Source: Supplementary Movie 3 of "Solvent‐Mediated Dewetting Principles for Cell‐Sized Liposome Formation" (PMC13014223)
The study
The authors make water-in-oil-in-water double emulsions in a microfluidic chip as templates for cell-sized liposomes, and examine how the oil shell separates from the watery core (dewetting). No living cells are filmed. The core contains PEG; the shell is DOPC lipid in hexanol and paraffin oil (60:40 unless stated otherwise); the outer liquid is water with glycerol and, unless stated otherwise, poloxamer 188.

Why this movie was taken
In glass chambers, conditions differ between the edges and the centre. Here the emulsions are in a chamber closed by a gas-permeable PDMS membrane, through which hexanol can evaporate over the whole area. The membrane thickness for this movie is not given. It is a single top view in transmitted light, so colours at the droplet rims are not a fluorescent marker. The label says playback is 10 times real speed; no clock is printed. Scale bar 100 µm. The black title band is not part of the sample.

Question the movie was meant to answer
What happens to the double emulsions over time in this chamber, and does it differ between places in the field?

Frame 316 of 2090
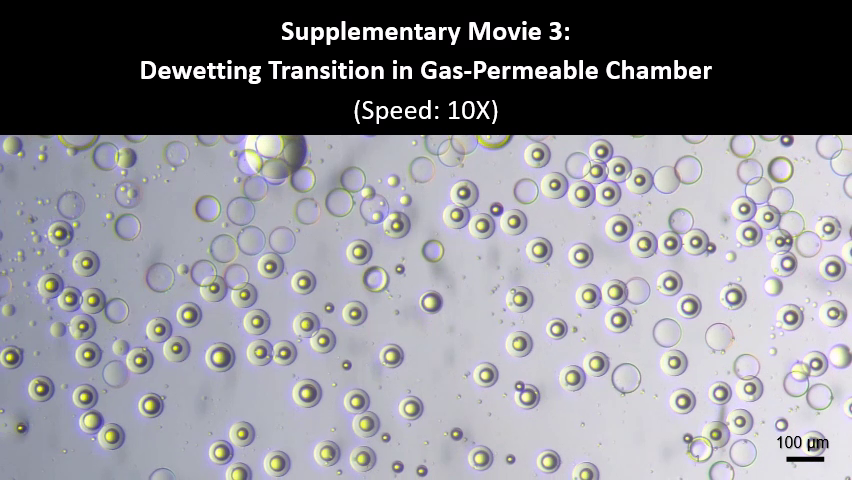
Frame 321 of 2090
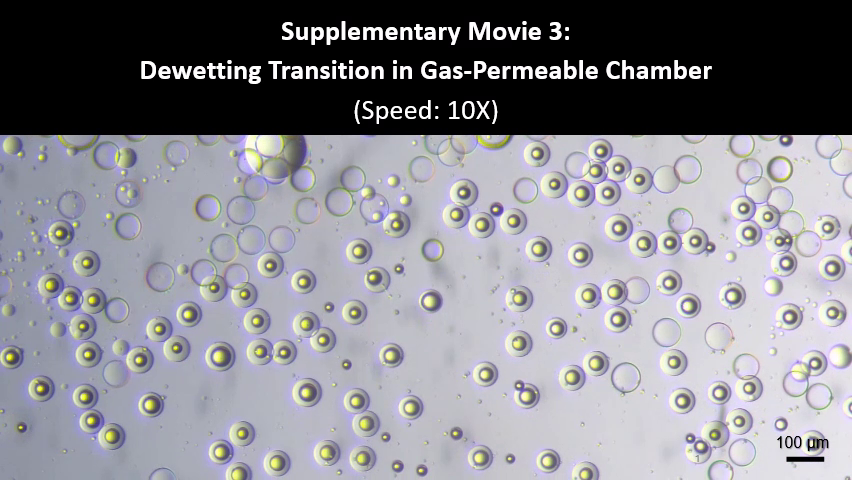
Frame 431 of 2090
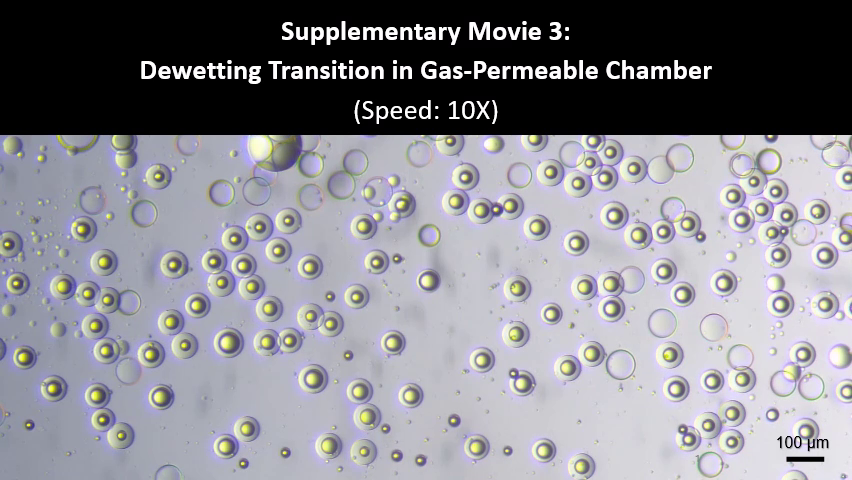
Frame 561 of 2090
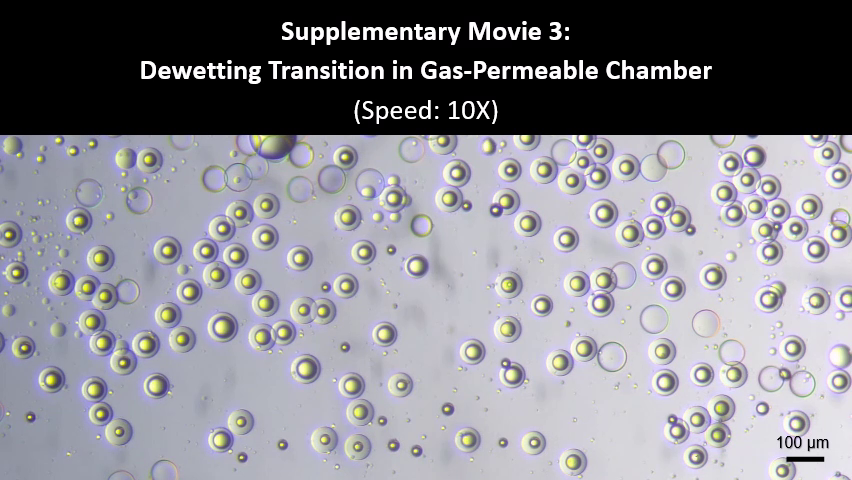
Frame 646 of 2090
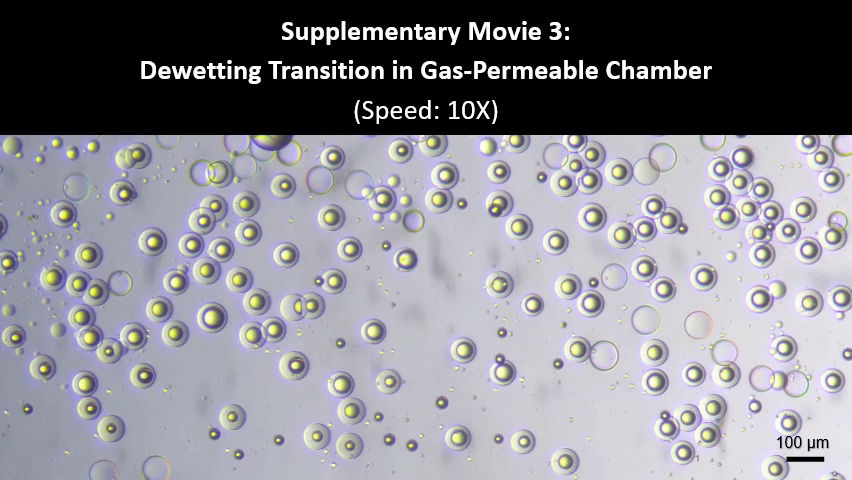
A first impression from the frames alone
Oil caps first grow broader, then snap to a compact drop. Seen: just after dewetting each core carries a small central cap. Between about frames 316 and 756 the cap's bright centre widens in most of them, then it drops abruptly to a small dark-rimmed drop while the core outline stays the same. Known: if steady hexanol loss only strengthened monolayer adhesion, the oil's contact with the core should shrink steadily. Inference: two effects may compete. Drainage of residual oil, a change of surface tension, or flattening of a buoyant cap against a chamber wall could broaden the cap before a second wetting transition. Rising refractive index of the oil could also widen the bright centre without a real change of shape.

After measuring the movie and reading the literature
Oil caps widen slowly, then suddenly shrink
In one movie, at least 23 oil caps on artificial cell-sized droplets first looked wider from above for minutes and then shrank to a compact bead, mostly within seconds; the paper describes a gradual, one-way change, but only a side view could prove what the caps' real shapes did.

What could not be tested comes first: there is no side view, so neither contact width nor oil volume is measured, and no other movie covers this stage.

When these droplets dewet, the oil shell gathers into a pocket on the watery core. The paper says that losing hexanol then steadily raises the pocket's budding angle, so from above it should only shrink. The first reader saw caps grow and then snap. That is in the film. Of 39 pockets with a sharp drop, 33 had a bright centre that grew first. The ring edge, a fairer test, grew and dropped in 27 of 33; after viewing every strip I keep 23. Typical sizes of the 33 were 15.5, 17.7 and 13.9 pixels. Growth lasts hundreds of frames; the drop mostly takes 4-8, about 1-3 s if played at 30 frames per second.

Without choosing on snaps, 68 long tracks gave 26 that widen and snap, 16 that widen without a snap in the track, 22 flat and compact, and only two that simply shrink. The film jumps at frames 301 and 317, but 18 growth phases follow them, snaps are spread from frame 625 to 1885, and compact objects hold their size. Most tracked cases are on the right, and only 12 lie in the reader's window.

The best reading is that the pocket flattens and spreads, then lets go. Early and final sizes are alike, no thrown-off oil is evident, and a simple ray trace says a rising refractive index would shrink the bright centre, so that alternative of the reader's fails. This remains inference.

Several results count against a simple story. Five of 33 pockets lose their liposome at or soon after the snap, so the core does not always survive and membrane tension may matter. My core-size fit is too weak to show that survivors keep their volume. A test for sticking to the PDMS ceiling was inconclusive. The paper's own series from a PDMS chamber shows plain shrinking (Fig. S7), and its droplet pairs show a steadily rising angle (Fig. S5c).

The nearest independent paper calls octanol dewetting metastable and path-dependent, but at its onset. What is left as new is the widening and the sudden drop of an already attached pocket, in one movie. A side view through one snap, with dyed oil, would decide.

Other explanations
1. Contact with or flattening on the PDMS ceiling, then release (about 18%). Against: before snapping, pockets move with their neighbours (residual 1.5 px per 100 frames of 7.5 px total; after, 2.1 of 8.5), and authors say they float free. Weak test: the shared motion could be stage drift, and pockets are slightly less mobile before than after. Not excluded.

2. Membrane tension or rupture drives the snap (about 15%). For: 5 of 33 lose the liposome at or soon after it. Against: 28 of 33 do not within the strip; but a small volume loss would escape the outline fit.

3. Pocket gains oil from film drainage, then loses it (about 12%). Against: similar early and final sizes, no ejected oil evident. Not excluded for part of the widening.

4. Rising refractive index alone (about 2%): wrong direction and cannot shift the ring out then in.

5. Focus, cuts, tracking (about 3% for the kept 23): asynchronous, 18 of 33 growths after the cuts, strips inspected.

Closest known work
Nearest: PMC13014223 (source, opened): same pockets and same wide-to-compact end states. New here: widening before the drop, and a drop that takes seconds, in at least 23 of 33 tracked snapping pockets.

PMC13102286 (passages opened): octanol double emulsions; calls dewetting generally metastable and path-dependent, with variable induction and fast dewetting once the pocket forms. Same idea of a kinetic barrier, but at onset; no widening then snap in the passages read.

PMC6189964 (passages opened): contact-line model of partly engulfed drops; kinetic factors can hold a partial state. No changing solvent or widening in the passages read.

PMC4735860 (passages opened): 1-octanol pocket splits off in minutes; different end.

PMC4667246 (search result only, not opened): stick-slip of evaporating drops on patterned solids, a loose analogy.

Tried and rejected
Yellow-centre tracking alone: identity switches. First outline fit locked on the ring; the second often sits at its lower limit, so the earlier claim that the core does not change was dropped. The count was cut from 33 to 27 by the ring test and to 23 by eye. Paired p-values from a check are not used as main evidence because the pockets were selected on a related measure. Compact controls were selected for being compact, so they test drift only. Movie 2 fit unstable. Refractive index alone rejected. Ceiling pinning test inconclusive.

